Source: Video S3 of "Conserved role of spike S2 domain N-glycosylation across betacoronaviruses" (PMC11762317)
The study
The authors remove N-glycans from the stem of the SARS-CoV-2 spike S2 subunit by Asn-to-Gln mutations, singly and in combination, and test what this does to spike in cells, virus-like particles and replicons.

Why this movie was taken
It belongs to a live-cell assay of cell-cell fusion (syncytia, multinucleated cells formed when spike-expressing cells fuse with ACE2-expressing cells). Human 293T donor cells were transiently transfected with the spike mutant G1345 (N1098Q, N1158Q, N1173Q and N1194Q, on a D614G, Flag-tagged spike), labelled with the green cytoplasmic dye CMFDA, and added onto a monolayer of unlabelled 293T-ACE2 acceptor cells. Companion movies show parent spike, other mutants and no spike. Single panel: grey is the transmitted-light image of all cells; green is the dye in donor cells. Incucyte imaging began immediately after mixing, every 2 h for 24 h; the clock is at lower right. Scale bar 400 µm; field 1.75 x 1.29 mm.

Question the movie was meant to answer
Do donor cells carrying this spike mutant form syncytia with the ACE2 cells over 24 h, and if so when and to what extent?

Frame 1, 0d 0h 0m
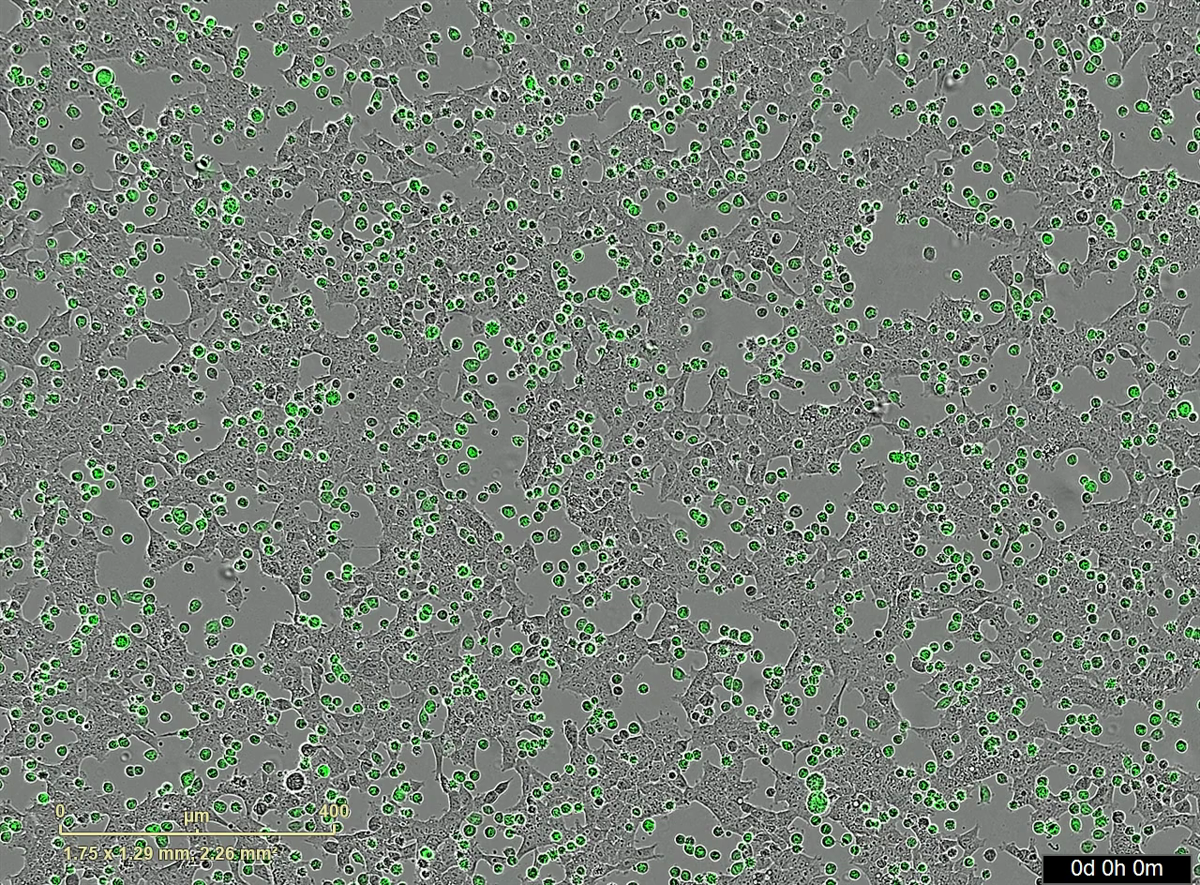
Two populations of human 293T cells have just been brought together, and they still have separate cytoplasms. The acceptors, which carry ACE2, are already attached and spread as a patchy monolayer with bare gaps. The donors, loaded with CMFDA, are mostly round and refractile, resting singly or in small clusters on the acceptors and in the gaps, as expected of freshly added suspended cells. Most dye-filled bodies are about 15 µm across, but a minority exceed 20 µm, including a touching pair of nearly 30 µm each near the lower edge and one of about 25 µm in the upper left. These giant donors are probably polyploid cells, multinucleated cells or tight clumps. Spike is not needed to make them, because the no-spike culture also starts with many. I see no broad dye-filled patches in the monolayer, so there is no evident donor–acceptor fusion at time zero.

From other work, spike on a donor's surface binds ACE2 on a neighbour, and proteolytically primed S2 then inserts its fusion peptide and refolds into a six-helix bundle, pulling the two membranes together. A fusion pore would let CMFDA spread into acceptor cytoplasm, and repeated fusions would build large multinucleated syncytia.

G1345 lacks four N-glycan sites in the S2 stem, the region that must flex and refold. The movie tests whether this spike can still drive fusion. A weak result could also reflect poor folding, surface delivery or cleavage: in another study, losing N1098 or N1173 alone reduced cleaved spike [PMC10891965].

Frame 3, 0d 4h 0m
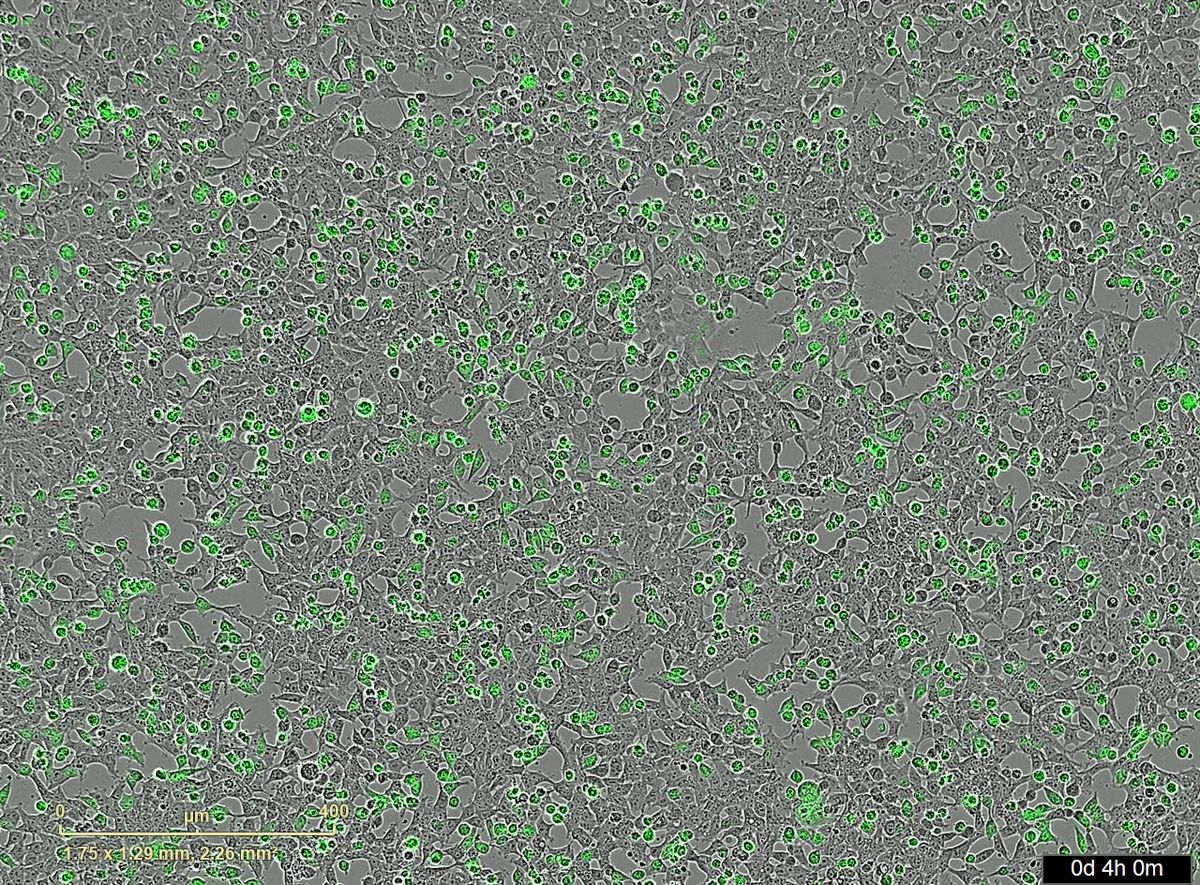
The donors are settling into the culture as adherent cells, and no clear fusion accompanies this. By 2 h many CMFDA-loaded cells have lost their round shape and become spindle-shaped or polygonal, especially where bare substrate was available. By 4 h they and the spreading acceptors have narrowed most gaps, probably through integrin adhesion and actin-driven spreading, since 4 h is too short for much growth. Somewhat over half of the initial number of donors are still round, mostly on crowded acceptors.

Spreading thins each cell and dims its dye, so fainter, wider signal alone does not show fusion. The most conspicuous dye patch, about 50–70 µm across at 2 h, lies exactly where the two giant donors sat near the lower edge, and is best explained by their flattening. Giant donors without spike flatten into similar patches over the same hours. Parent spike looks different by 4 h: smooth, borderless sheets more than 100 µm wide, with faint dye pooled around groups of nuclei. The nearest resemblance here is one small, thin sheet beside the central gap, where three faint dye bodies lie among cells with indistinct borders at 4 h. This could be a single local fusion or a few thin donors, and dim flat donors also occur without spike. Elsewhere unlabelled neighbours keep distinct outlines.

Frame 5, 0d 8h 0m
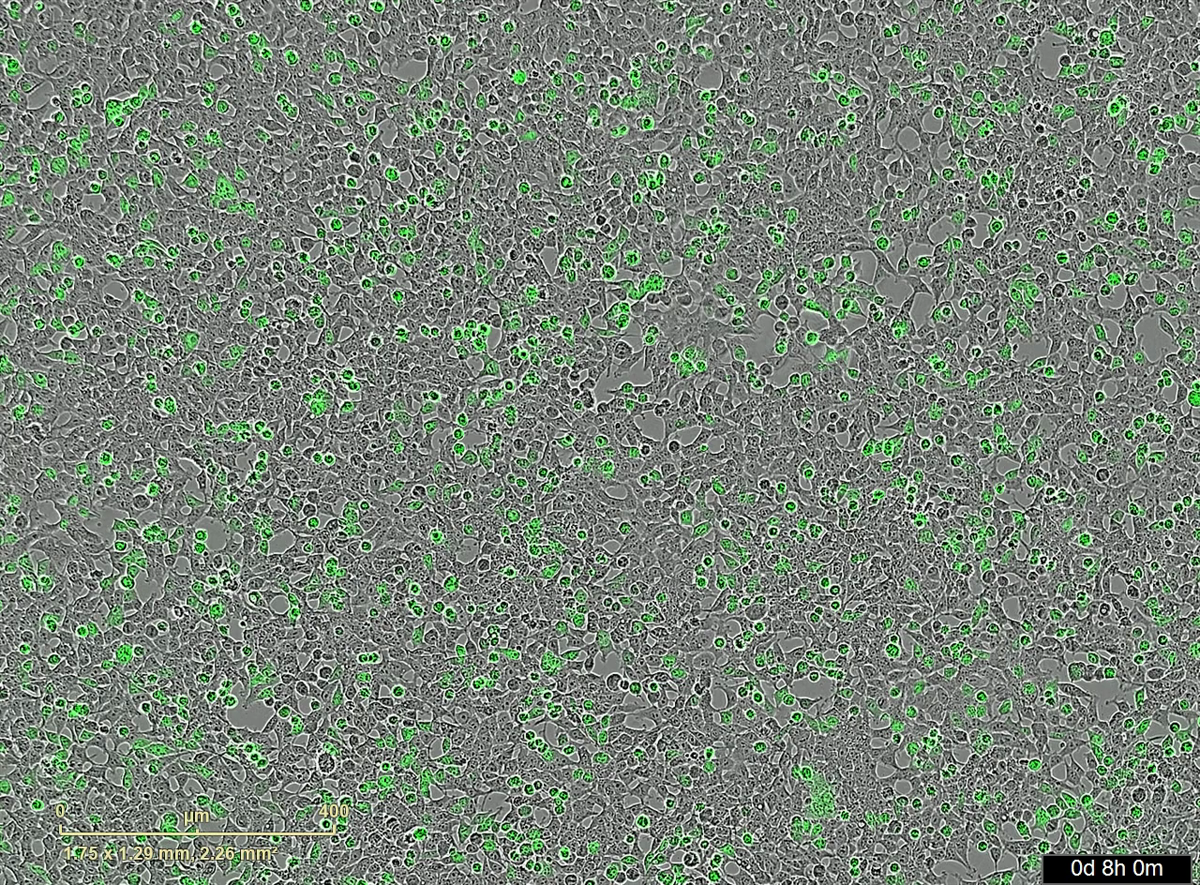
The donors keep flattening and the monolayer closes almost all its bare gaps, while signs of fusion do not increase. The lower-edge patch changes shape but covers much the same dye area at 8 h as at 4 h, roughly 4,500–5,000 µm². Its total length, a little over 100 µm, includes separate donors touching its ends. A syncytium recruiting acceptors should enlarge and dilute its dye, so this steadiness favours giant donors that have finished spreading. The upper-left patch also has a local origin: a large round donor, still about 25 µm across at 4 h, flattens by 6 h and its dye area roughly doubles or more, as spreading alone could do. Neighbouring donors beside it make the patch look larger at 8 h. Several other dye patches are two to several cells wide, and donors packed side by side can account for them.

In the thin sheet beside the central gap, the three faint dye bodies of 4 h are reduced to a faint trace or two by 6–8 h, so this possible fusion is not growing. Spreading, and perhaps some division, has increased donor–acceptor contact, yet most dye still lies in single-cell-sized bodies, many of them round. The no-spike culture looks much the same at this time, whereas parent-spike donors have already built broad, smooth syncytia. This glycan-depleted spike therefore shows little or no fusion that can be told from background.

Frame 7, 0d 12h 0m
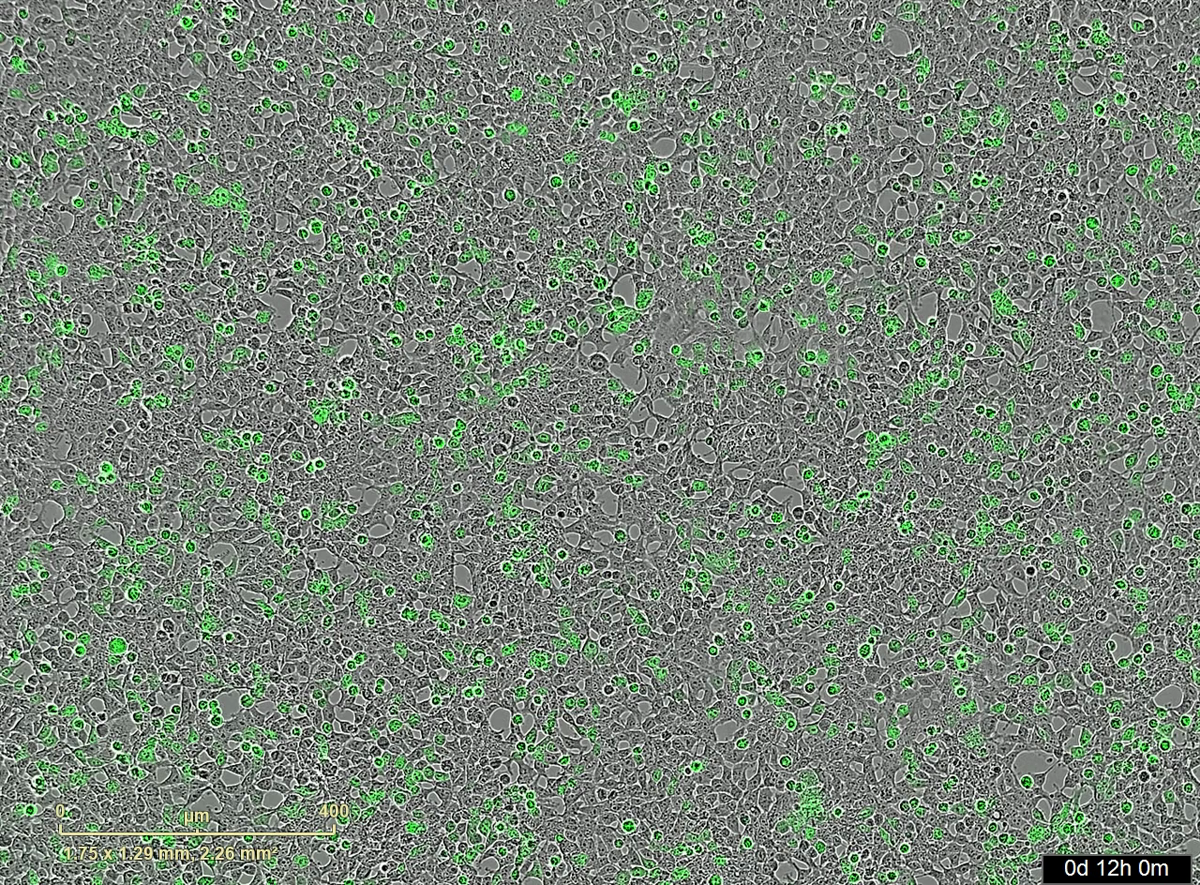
Most donors have now become flat members of the monolayer, though roughly 30% as many are round as at the start, and no fusion wave accompanies the change. Fewer donors are round at 12 h than at 8 h, and more CMFDA lies in dim, polygonal or mottled areas among unlabelled cells. Spreading explains much of this, with division or dye loss possibly adding to the dimming. Mottled patches of this kind are at least as large and common in the no-spike culture at 12 h, so they are not a measure of fusion.

The lower-edge patch persists in place without enlarging. The upper-left patch now belongs to a longer strip because dye-loaded neighbours touch it, and joining of donors in this way needs no fusion. One compact body toward the left, about 25 µm across, has been a single large donor since mixing; it flattened slightly around 8 h and is round again at 12 h, perhaps preparing to divide or simply loosely attached.

The large central gap has narrowed further, so donor–acceptor contact is extensive. By this time parent-spike cultures contain smooth, borderless syncytia about 200–300 µm across, and none is seen here. Fusion by this mutant is therefore absent or very weak so far, though spike surface levels are unknown.

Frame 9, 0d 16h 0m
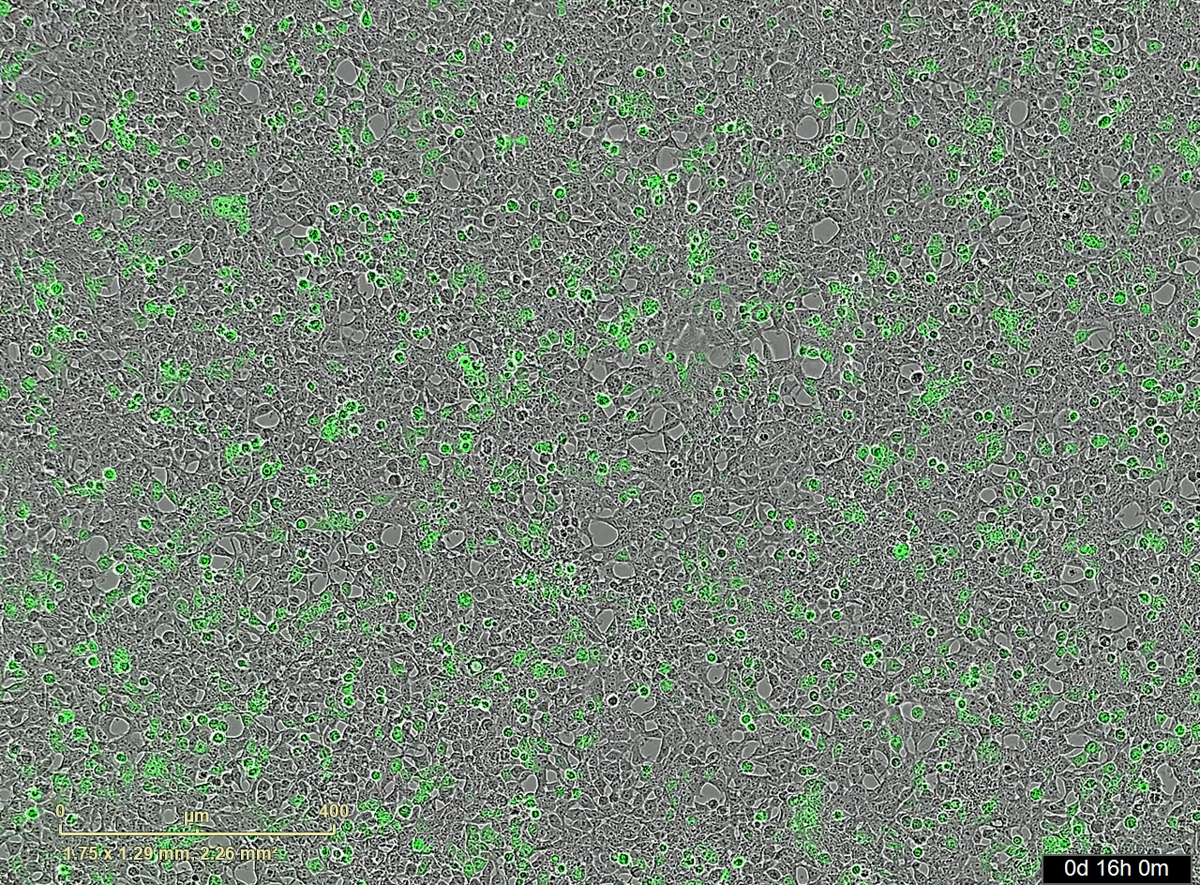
No wave of syncytium formation runs through the now nearly continuous monolayer, and the dye patches still behave like grouped or giant donors. The upper-left patch changes between 12 and 16 h from an irregular strip into a block about 50 µm across, its CMFDA surrounding several dark, round areas that could be nuclei or vacuoles. The dye-loaded neighbours that lined the strip have drawn close to the original giant donor, so packing of donors, or donor–donor fusion, could produce the block without any acceptor joining. The lower-edge patch, roughly 100 µm long with its neighbours, persists without growth, and several other multi-cell-wide patches also persist.

The large round donor toward the left is by 14 h replaced by two adjoining dye-filled lobes, still paired at 16 h. This probably reflects rounding followed by division, the opposite of fusion, although uneven flattening of one cell is possible.

About a quarter as many donors are round as at the start; some may be poorly attached, dividing or dying. Small gaps open and close as cells move, yet contact is ample, so lack of contact is an unlikely main limit. Parent-spike donors form broad syncytia within this time under similar contact. Weak S2 refolding, poor cleavage, low surface spike or uneven transfection could each explain the difference.

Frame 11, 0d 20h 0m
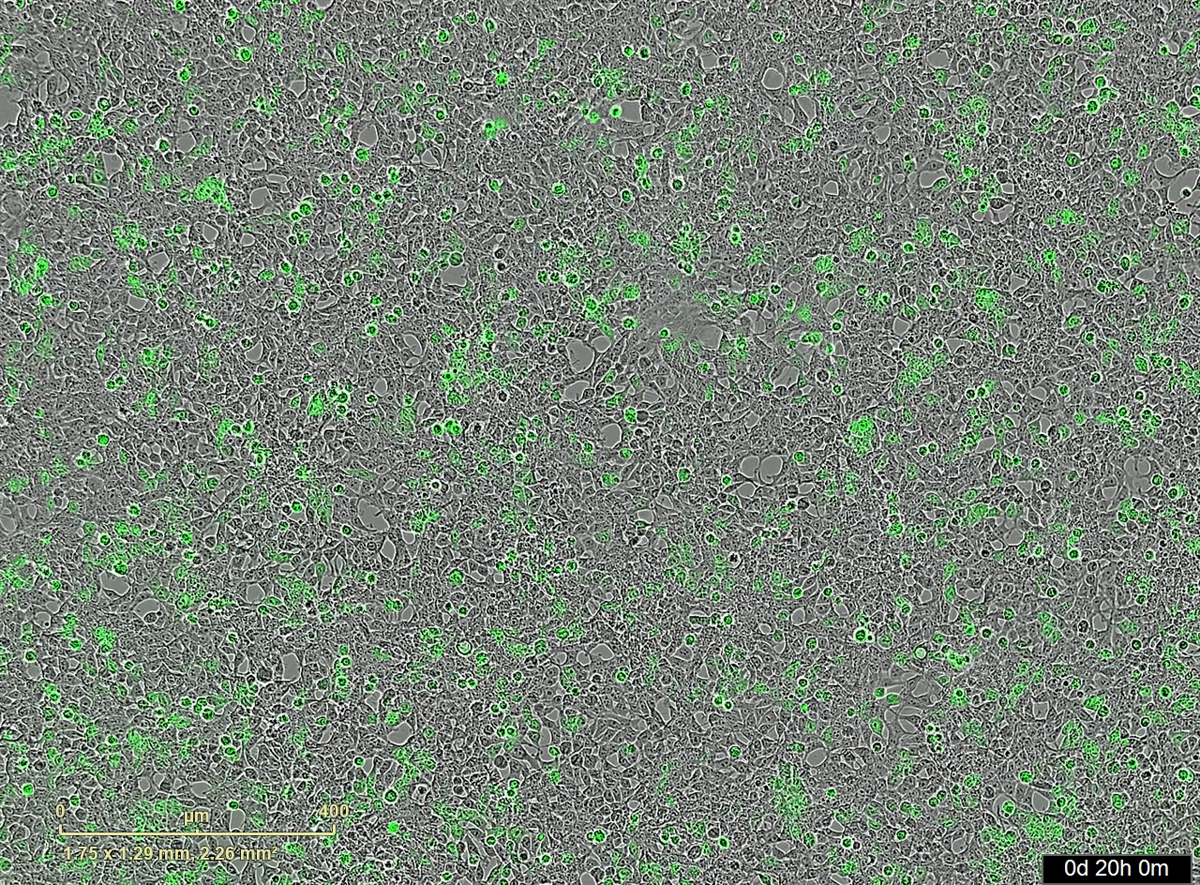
The monolayer is nearly closed and its cells rearrange, but the dye-filled islands change shape without recruiting acceptors. The upper-left patch draws in from a block to a rounded patch by 18 h and a tapered one by 20 h, without clear net growth. It moves as one unit, as either a giant donor with attached neighbours or shared cytoplasm would under cortical actomyosin tension. Toward the right, a loose donor group has likewise condensed into a bright, mottled patch about 40 by 60 µm; separate bodies could still be made out in it before it condensed, so compaction of adhering donors is the simpler reading. The lower-edge patch persists with little expansion.

Thin, streaked cells now cover more of the central gap, and a smaller group bridges gaps toward the lower right. In the lower-right group, individual cells with their own borders and nuclei stretch between holes, so these are separate cells under tension and not a dye-diluted syncytium. The central sheet is harder to resolve and carries little dye.

Many donors remain round and single at 20 h. The no-spike culture shows equal or larger mottled dye patches, whereas parent spike by now has merged wide areas into smooth sheets. This mutant therefore shows no late surge of fusion.

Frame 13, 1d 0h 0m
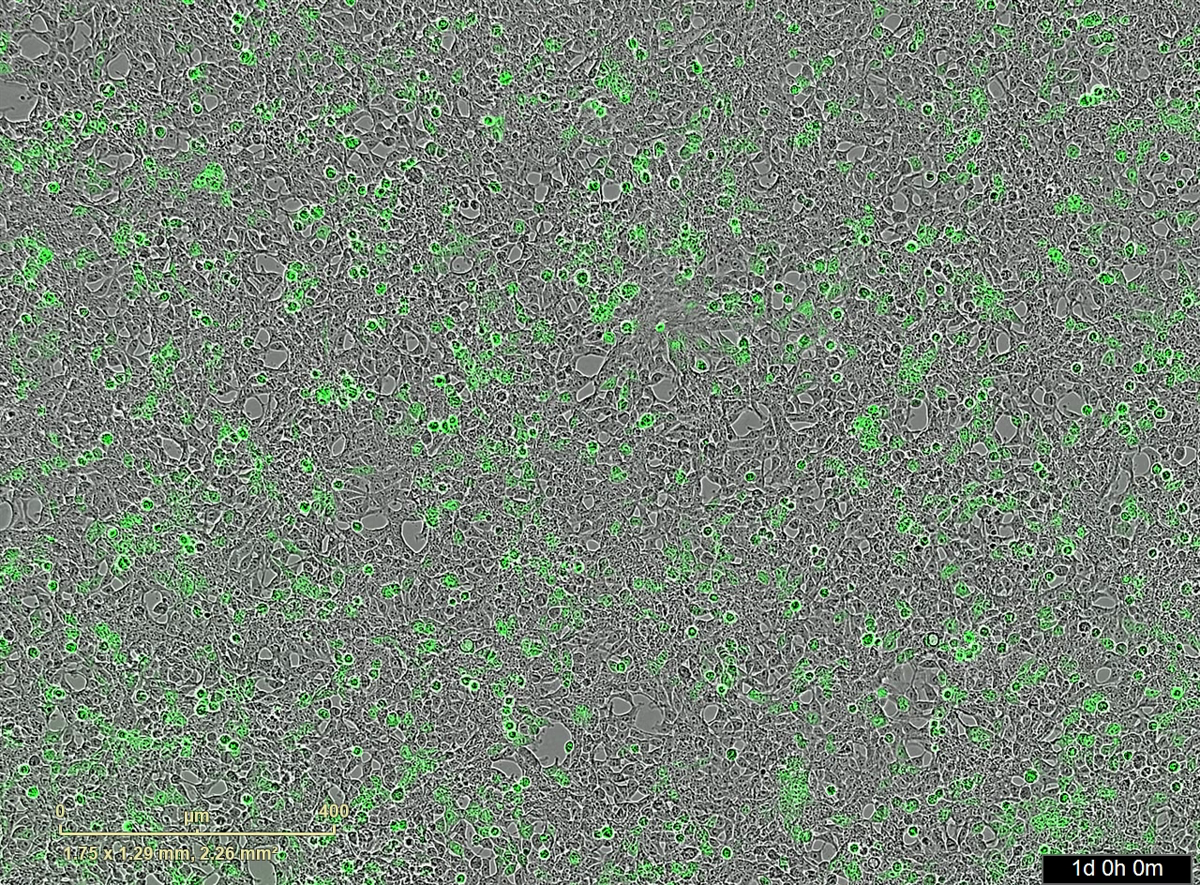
By 24 h this spike mutant has produced no broad syncytium and no late wave of fusion. The upper-left patch rounds up again by 22 h and is an irregular block about 50 µm across at 24 h, with CMFDA still surrounding dark round areas. Its shape has cycled without lasting growth, as a giant donor with adhering neighbours or a small syncytium with a contractile cortex could do. The compact patch toward the right bends and loosens a little into a mottled group in which separate bodies show again, which favours clustered donors. The lower-edge patch keeps its place and size, with much the same dye area as at 4 h.

Thin, dye-poor cells fan across a gap left of centre while gaps open elsewhere, so the monolayer is probably balancing spreading against contractile tension. Cell borders run through this fan, so it is made of separate stretched cells, and similar fans form in the companion G12345 culture.

About a quarter as many donors are round as at the start, even after a day of contact. At the same time the no-spike culture holds mottled dye patches at least as large as these, while parent spike has formed smooth syncytia hundreds of micrometres wide, with gaps opening around them. G1345 thus looks close to background and far below parent. Without nuclear labels and spike surface levels, I cannot exclude rare small fusions or say which step fails.

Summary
Spike on CMFDA-loaded donors can bind ACE2 on neighbouring acceptors. From other work, S2 then refolds and merges the two membranes, which would let dye enter shared cytoplasm. At 0 h the donors were round, mostly single cells of about 15 µm, with a minority of giant donors of 20–30 µm, on a patchy acceptor monolayer. By 4 h many had attached and flattened, and by 8 h both populations had closed almost all gaps. The two most conspicuous dye patches arose from giant donors already present at mixing. The lower-edge patch formed by 2 h where two of them sat, and kept nearly the same dye area from 4 to 24 h. The upper-left one flattened from a large round donor between 4 and 6 h, drew in neighbouring donors to form a block by 16 h, tapered by 20 h and was a block again at 24 h. Mottled, multi-cell-wide patches became more common from 12 h, probably through donor spreading, clustering and perhaps division. No fusion wave crossed the monolayer, and about a quarter as many donors were round at 24 h as at the start.

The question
Donors carrying G1345 form no clear syncytia over 24 h, and any fusion is too rare or small to separate from background. Companion movies give the scale. Parent spike makes smooth, borderless sheets more than 100 µm wide by 4 h, about 200–300 µm by 12 h and larger by 24 h, with dye around many nuclei. G1 (N1194Q family single mutant in the companion set) also shows broad dye-filled patches from 4 h. The no-spike culture contains giant donors at 0 h that flatten into similar patches, and its mottled dye areas at 24 h are at least as large as those here. G1345 resembles no spike and G12345. One thin sheet beside the central gap, with three faint dye bodies at 4 h, is the most fusion-like spot, but its dye fades by 8 h. One field per condition, uneven donor and dye loading, unlabelled acceptors and unresolved nuclei limit the comparison. Whether the defect lies in refolding or in folding, cleavage or surface delivery needs spike surface and cleavage measurements; in another study, losing N1098 or N1173 alone reduced cleaved spike [PMC10891965].

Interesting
First, giant donors imitate syncytia. They are present before any contact with acceptors and also occur without spike, so a dye patch of 50–100 µm is not evidence of fusion in this assay. Confidence is high in their origin and low in their nature, which could be polyploidy, earlier donor–donor fusion or clumping. Nuclear staining of donors before mixing would tell.

Second, thin, dye-poor cells fan across gaps at 20–24 h. Where borders can be followed they are separate stretched cells, and similar fans form with G12345, so they probably reflect monolayer tension. The central sheet is less certain; a second dye in acceptors and a membrane label would settle it.

Third, more donors stay round for 24 h here, about 24% of the starting number, than with parent (about 11%) or no spike (about 8%), and G12345 is similar to this movie (about 21%). Misfolded spike could burden donors and slow attachment, but crowding, viability or division could also differ between wells. Confidence is low with one field each; viability, mitotic and Flag surface staining in replicate wells would test it.

